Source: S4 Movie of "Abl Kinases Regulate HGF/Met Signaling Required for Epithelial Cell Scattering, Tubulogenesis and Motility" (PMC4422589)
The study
The authors use cultured MDCK (dog kidney) epithelial cells, among others, to test what the Abl-family kinases Abl and Arg do downstream of Met, the receptor for hepatocyte growth factor (HGF), in cell shape, movement and the cytoskeleton.

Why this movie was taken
It is the drug-treated member of a pair; its control is HGF with DMSO only. MDCK cells expressing a RhoA FRET biosensor were serum-starved overnight, then given 50 ng/ml HGF with 20 µM GNF2, an allosteric Abl/Arg inhibitor. Single panel: the FRET signal (FRET channel divided by CFP) in pseudo-colour, reporting RhoA activity. No colour key is shown; warmer colours presumably mean a higher ratio. Black is masked, cell-free background. Methods give one image every 45 s, with three baseline images before HGF; the caption gives 3 h of treatment, which fits 241 frames, although the methods say 4 h. No clock or scale bar is printed.

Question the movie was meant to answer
With the Abl inhibitor present, does RhoA activity change after HGF is added, and if so when and where in the cells?

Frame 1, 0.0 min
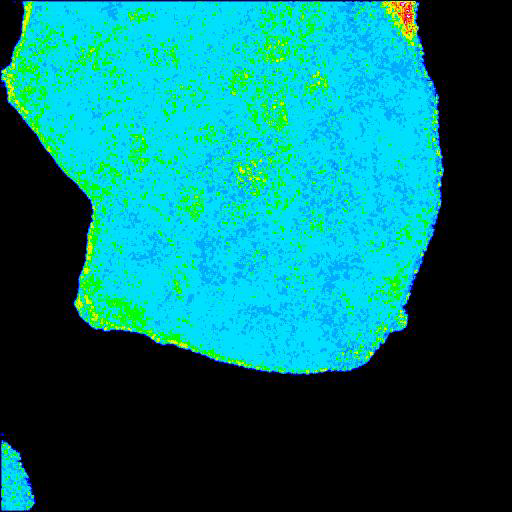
These MDCK cells grow as a cohesive epithelial island, joined by cadherin junctions and anchored to the dish. The sensor does not resolve cell borders, but roughly thirty faint, oval, evenly spaced higher-ratio patches have the size and spacing of nuclei, so the field probably holds at least that many cells. RhoA cycles between GDP-bound (off) and GTP-bound (on) states. In its active form it drives actomyosin contraction through ROCK and filament assembly through formins. In MDCK cells generally, HGF activates Met, and the cells spread, loosen their junctions and, over hours, scatter, which requires coordinated Rho-family signalling. Abl and Arg can act downstream of Met. GNF2 binds their myristate pocket rather than the ATP site (PMC3018526) and is thought to favour the autoinhibited shape, so the test is whether HGF can still change RhoA activity with these kinases restrained.

By the stated protocol this is a pre-HGF baseline in serum-starved cells. The island is compact, with mostly smooth free edges and few protrusions, and RhoA activity is apparently low and fairly even between the patches. The patches may reflect cell thickness or sensor distribution around nuclei rather than local RhoA. The ratio rises along one free flank and its corner, perhaps reflecting RhoA at contractile edge actin, but the opposite flank lacks a comparable rim, so slight channel misalignment could contribute. One small marginal region reads much higher, possibly a rounded or stressed cell, and is not representative of the island.

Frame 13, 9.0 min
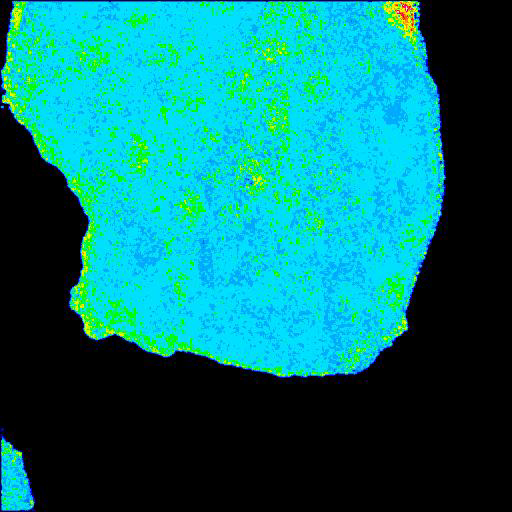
The island's margin has begun to push out while RhoA activity across its interior stays essentially at baseline. By the stated protocol HGF arrived just after 1.5 min. From about 3 to 4.5 min, cells along the concave flank, its corner and the adjoining lower margin extend small rounded lobes, turning a smooth edge scalloped; the far end of the concave flank, where the island leaves the field, advances fastest, by nearly half a nuclear width in the 7.5 min. The opposite flank barely moves. Early Met signalling through PI3K and Rac, driving Arp2/3 actin assembly, is a likely cause, and would mean GNF2 does not block this first step. Before 1.5 min the margin shifts only slightly and forms no lobes, but without an HGF-free island spontaneous ruffling cannot be excluded.

The higher-ratio rim travels with the lobes and widens within them, as expected if RhoA is active in protruding edges, although thin, dim margins also give unreliable ratios. The nucleus-sized interior patches only flicker. There is no island-wide RhoA rise so far, and the cells remain cohesive.

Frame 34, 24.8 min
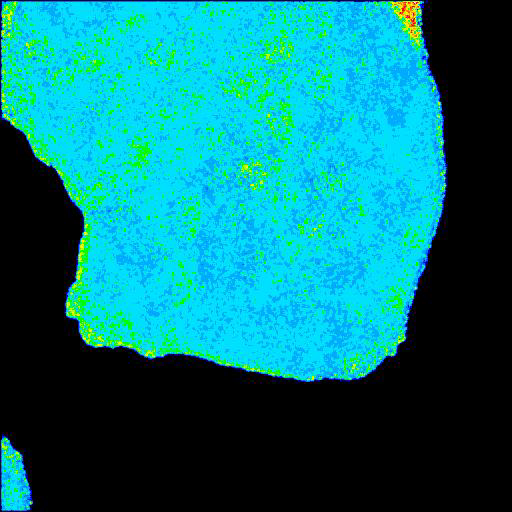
The island is spreading as a sheet, and RhoA activity shows no sustained rise more than 20 min after HGF. The earlier burst of lobes has given way to a steadier creep that already accounts for about half of the area gained since the start. Cells at the concave corner gain most, the upper concave flank and the convex end of the lower margin gain nearly as much as each other, and the far end of the concave flank runs out of view by about 18 min, while the opposite flank moves less. Continued Rac- and Arp2/3-driven protrusion, with new adhesions holding the gains, would probably explain this, and no cell pulls away.

The higher-ratio rim persists at the corner and concave flank without spreading inward, so any RhoA activation remains confined to the edge. The interior stays flat until about 23 min, then dips slightly in the last two frames. The nucleus-sized patches keep their identity and shift by at most about half a nuclear width, so they are features of individual cells rather than travelling RhoA pulses. In the paired DMSO movie the interior already reads higher from about 15 min; the flat interior here fits Abl/Arg inhibition blunting that response, although a later one is still possible.

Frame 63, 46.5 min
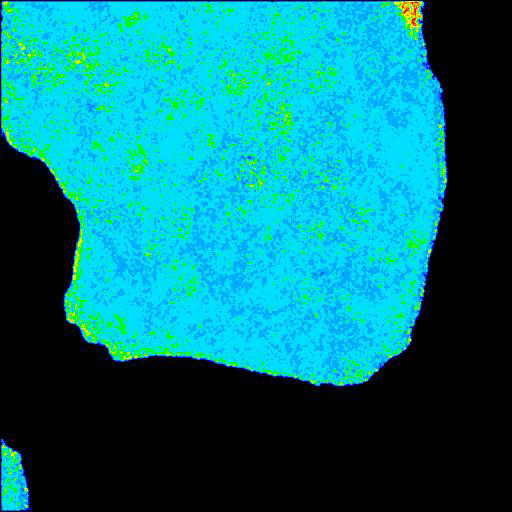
The island keeps creeping outward as a cohesive sheet, and RhoA activity across its interior still shows no rise above baseline about 45 min after HGF. The main change in ratio is a fall: between about 24 and 30 min it steps down in the interior and the edge rim alike, then recovers only partly by 46.5 min. A drop this fast and uniform, with less grain in the signal, is more likely a focus or exposure change than every cell switching RhoA down together, though the movie cannot exclude a brief real fall.

Cells along the upper concave flank gain the most ground, gradually filling the recess, and the lower part of the opposite flank, slow until now, advances nearly as far. Near the concave corner an earlier lobe is absorbed as the margin beside it fills in, and a new one forms by about 43 min, so protrusion is still turning over, probably through Rac- and Arp2/3-driven actin assembly.

The higher-ratio rim stays strongest along the slower stretch just above the corner, whereas the faster upper flank has a weaker, patchier one. RhoA-driven actomyosin tension might hold that stretch back, but the edge ratio remains uncertain. Some nucleus-sized patches have now shifted by about one nuclear width since the start, so the cells inside move as the sheet spreads. The high-ratio marginal region shrinks by roughly a third. No cell detaches.

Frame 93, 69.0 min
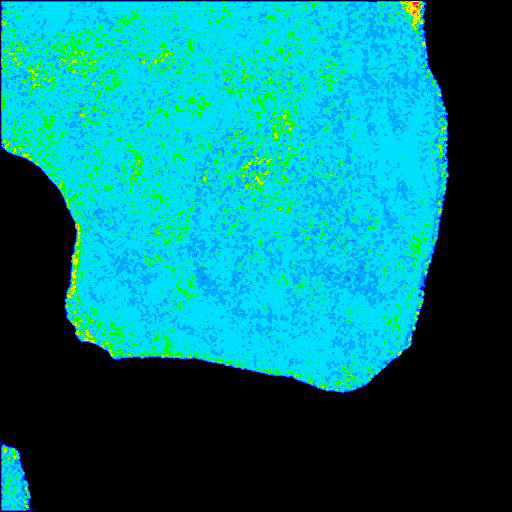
The island keeps spreading as a cohesive sheet, and RhoA activity in its interior has climbed back only to about its baseline more than an hour after HGF. Cells of the upper concave flank fill more of the recess, and the irregular edge there becomes a smooth arc. The convex end of the lower margin also advances, while the opposite flank hardly moves. At the concave corner the lobes flatten and partly merge, so local ruffling seems to be giving way to a more even advance, probably Rac-driven protrusion with edge tension smoothing it.

The higher-ratio rim strengthens a little just above the corner, where the edge also creeps slightly outward, and weakens at the corner itself. That weakens the idea that RhoA tension simply holds this stretch back. Two central nucleus-sized patches look stronger now, and the central cells as a group read higher than at 46.5 min, but only up to their level before HGF, so this completes a recovery from the drop at 24 to 30 min rather than showing a clear RhoA response. The patches keep drifting outward with the sheet. The high-ratio marginal region shrinks by more than a third, either calming or sliding out of view. No cell detaches.

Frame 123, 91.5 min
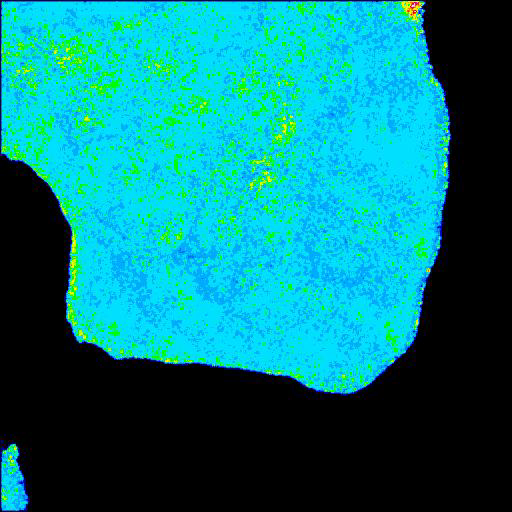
The island is still creeping outward without scattering, and RhoA activity in its interior is no higher than baseline about 90 min after HGF. Spreading has not yet slowed relative to the previous interval. Cells of the upper concave flank keep moving into the recess as fast as before, the stretch just above the corner straightens as its shallow hollow fills, and parts of the lower margin and the opposite flank edge forward. The notched corner holds its shape. Rac-driven protrusion, balanced by edge tension and intact junctions, would probably account for this.

The higher-ratio rim still marks the stretch above the corner as that edge advances, so signal there accompanies slow protrusion rather than arrest, while the rim at the corner itself fades. The paired central patches fade and recover, again no sustained RhoA response. The neighbouring cell or island at the field's edge reshapes from about 76 min: part of its tip withdraws, leaving a small projection, and its side recedes slightly. This looks like local retraction, without a clear accompanying RhoA rise.

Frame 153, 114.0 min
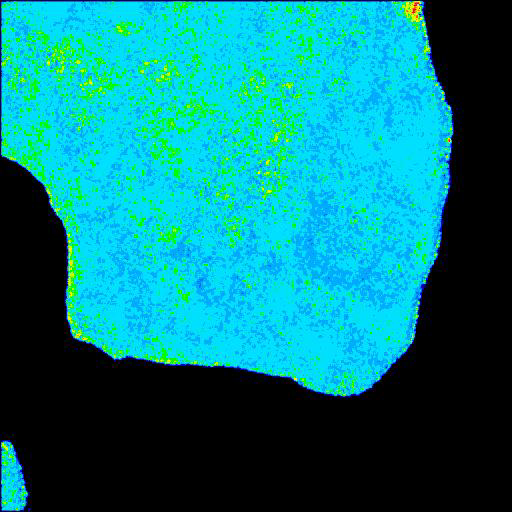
The island keeps creeping outward as an intact sheet, and its interior RhoA activity shows no sustained rise above baseline nearly two hours after HGF. Most of the gain is along the concave flank, where cells push into the recess and round off the bend above the corner. A small shoulder appears midway along this flank at about 106 min, partly smooths out, and is distinct again by 114 min, so protrusion still turns over locally, probably through Rac-driven actin assembly. The corner fills slightly, while the lower convex end and the opposite flank gain little.

The higher-ratio rim stays on the flank above the corner but weakens from about 100 min, and the new shoulder has a brief higher spot behind it, consistent with RhoA acting at active edges, though edge ratios remain uncertain. Central patches look slightly broader in the last frames, but the central cells only match their level before HGF. The neighbouring cell or island loses its projection and regains a smooth taper without winning back the ground it lost, so its retraction has paused.

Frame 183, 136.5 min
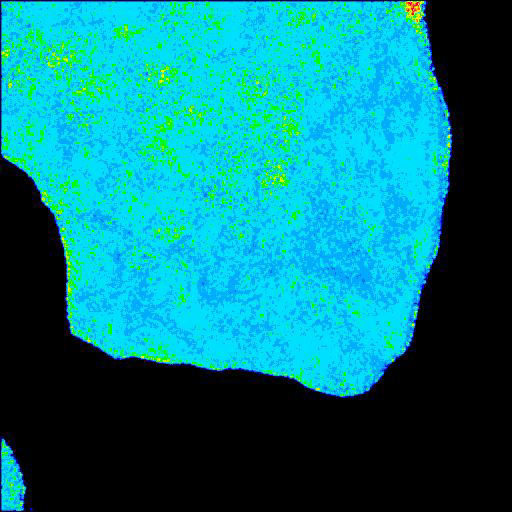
The island's overall area has almost stopped growing, and RhoA activity in its interior shows no rise about 135 min after HGF; if anything it has begun to slip, most clearly beside the opposite flank, where it now reads below baseline. Advance is confined mostly to the concave flank: cells at the bend fill the recess, the mid-flank shoulder merges into a smooth arc by about 125 to 129 min, and a small new bulge forms higher up by 136.5 min. A shallow lobe also appears on the lower margin from about 121 min and persists. Rac-driven protrusion probably continues in small bouts, with edge tension smoothing each one. The convex end and opposite flank gain almost nothing and recede slightly in places.

The higher-ratio rim above the corner becomes thinner and patchier after about 120 min and fades at the corner itself, so edge RhoA activity may be easing, although the edge ratio remains uncertain. The broader central patches seen at 114 min did not last, so they were not an emerging response. The neighbouring cell or island narrows again. No cell detaches, so junctions probably still hold.

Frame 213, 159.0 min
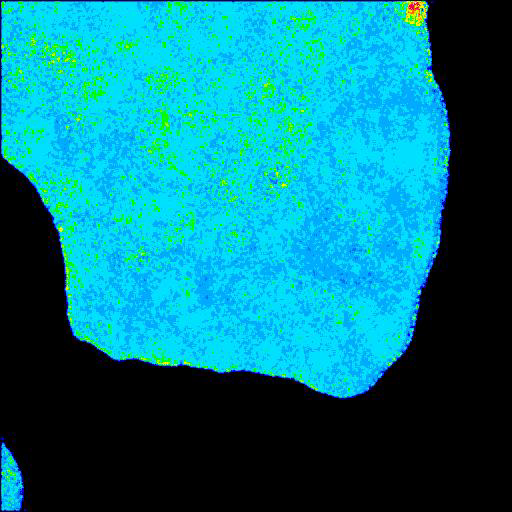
The island has almost stopped spreading, and its interior RhoA activity drifts a little below baseline more than two and a half hours after HGF. Cells of the concave flank gain hardly any ground. The small bulge high on this flank flattens, and the sharp corner below becomes slightly blunter from about 147 min. Protrusion here is probably now balanced by edge tension and by junctions that hold the cells together. Elsewhere, slight filling beside the convex end makes that margin smoother, and the neighbouring cell or island recedes a little.

The higher-ratio rim above the corner waxes and wanes from frame to frame, and some signal lies again along the corner's lower side, but averaged over several minutes both stretches keep weakening, so the easing seen at 136.5 min continues. The central patches dim too, and the interior falls gently in every region, most beside the opposite flank. RhoA activity may be declining, or the sensor signal may be drifting. The high-ratio marginal region enlarges somewhat at the end, perhaps local rounding or stress, but the rise does not spread into the sheet. No cell detaches.

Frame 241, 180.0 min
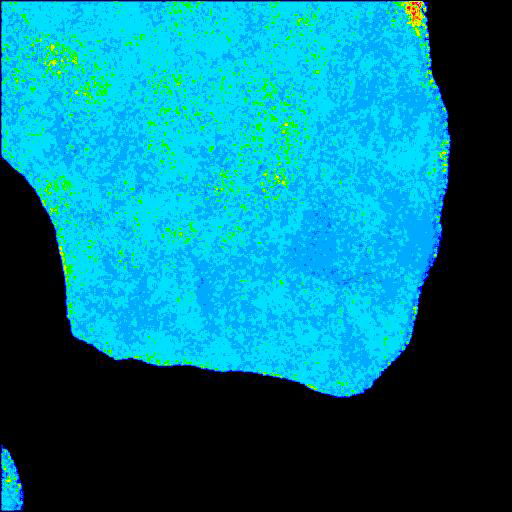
The island ends three hours of imaging as a cohesive, nearly stationary sheet, and RhoA activity in its interior never shows a sustained rise. Cells of the concave flank gain only a sliver, mostly around the bend, while the neighbouring cell or island recedes slightly at its tip. Weak protrusion is probably balanced by edge tension and intact junctions.

The interior drifts lower across the whole sheet, most beside the opposite flank, and now reads below its level before HGF; the rim along the concave flank and corner also keeps weakening. This may be a small RhoA decline or sensor drift. Nucleus-sized patches fade but several can still be recognised. A short higher-ratio stretch on the opposite flank brightens again after dimming at 159 min, without obvious protrusion, so edge signal does not simply track advance. The high-ratio marginal region stays local.

With Abl/Arg inhibited, HGF is therefore followed by modest spreading without an island-wide RhoA response. In the paired DMSO movie the interior ratio rises from about 15 min and stays up, which fits Abl/Arg linking Met to RhoA, although each condition here is one island. The DMSO island does not scatter within three hours either, so cohesion at this time is not evidence of drug action.

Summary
RhoA switches between inactive GDP-bound and active GTP-bound states, and active RhoA drives actomyosin contraction and formin-based actin assembly. HGF activates Met, which in MDCK cells generally promotes spreading, loosening of junctions and, over hours, scattering. Here GNF2 restrains Abl and Arg.

Before HGF, the island was compact, with a low, even ratio between nucleus-sized patches and a higher rim along the concave flank and corner. At about 3 to 4.5 min, soon after HGF, cells there extended lobes, probably through Rac and Arp2/3. Steadier spreading followed: about half of the final gain came by 25 min and nearly nine tenths by 91.5 min, and the visible area levelled off after about 115 min, at 12% above the start. Protrusion was then probably balanced by edge tension and intact junctions.

Interior RhoA activity never rose above baseline for long. It stepped down everywhere at about 24 to 30 min, probably an imaging change, recovered by about 70 min, and drifted below baseline from about 115 min to the end. The rim flickered but weakened overall, most at the corner. No cell visibly detached.

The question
With the Abl inhibitor present, I see no sustained, island-wide rise in RhoA activity during three hours with HGF. Higher signal stays in edge stretches, nucleus-sized patches and one marginal region, all mostly present before HGF. The share of the interior reading clearly high went from about 6% before HGF to 5 or 6% at 70 to 114 min and 2% at the end.

The paired DMSO movie shows what is missing: from a similar start, its central cells read higher from about 15 min, and the high share reached about a quarter of the interior by 90 min and stayed there. The HGF-only control also rises, and the sister movie with a second Abl inhibitor, STI571, stays low. So the sensor can report a response, and these movies together support Abl/Arg acting between Met and RhoA. The limits are one island per condition, unknown display scaling, and edge ratios that thin margins and channel misalignment make unreliable. The late slip may be drift, since the DMSO signal also eases slightly after about 136 min.

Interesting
1. Spreading occurs without a RhoA rise, so a Met-to-Rac route probably survives GNF2. This island gained 12% in visible area against 47% for DMSO, yet the STI571 island, also without a strong RhoA rise, gained 39%. Slower spreading may therefore reflect this larger, cropped island or GNF2 itself rather than low RhoA. The direction of control is also interesting: Arg can phosphorylate and activate p190RhoGAP (PMC6523970), which would lower RhoA, whereas here inhibition goes with less RhoA activity. Test: vehicle without HGF, a Rac sensor, Abl/Arg knockdown, and RhoGEF and p190 activity.

2. The interior patches look like single nuclei and move outward with the sheet, many by one to two nuclear widths: those near the concave flank toward it, and several on the other side toward the opposite flank. Cells probably flatten and stretch as the edge advances, as in HGF-treated MDCK islands, where expansion followed the projected area of individual cells (PMC5379206). The displacement is clear; nuclear identity is likely but unlabelled, and the higher ratio there may reflect thickness or sensor distribution rather than RhoA. Test: nuclear and membrane markers, and a nonbinding sensor.

3. The visible part of the neighbouring cell or island shrinks by more than a third while the main island spreads. Group size or adhesion might determine whether protrusion wins over contraction, but most of that group lies out of view and it may simply have moved. Test: wider fields, islands of defined size and traction-force measurements.

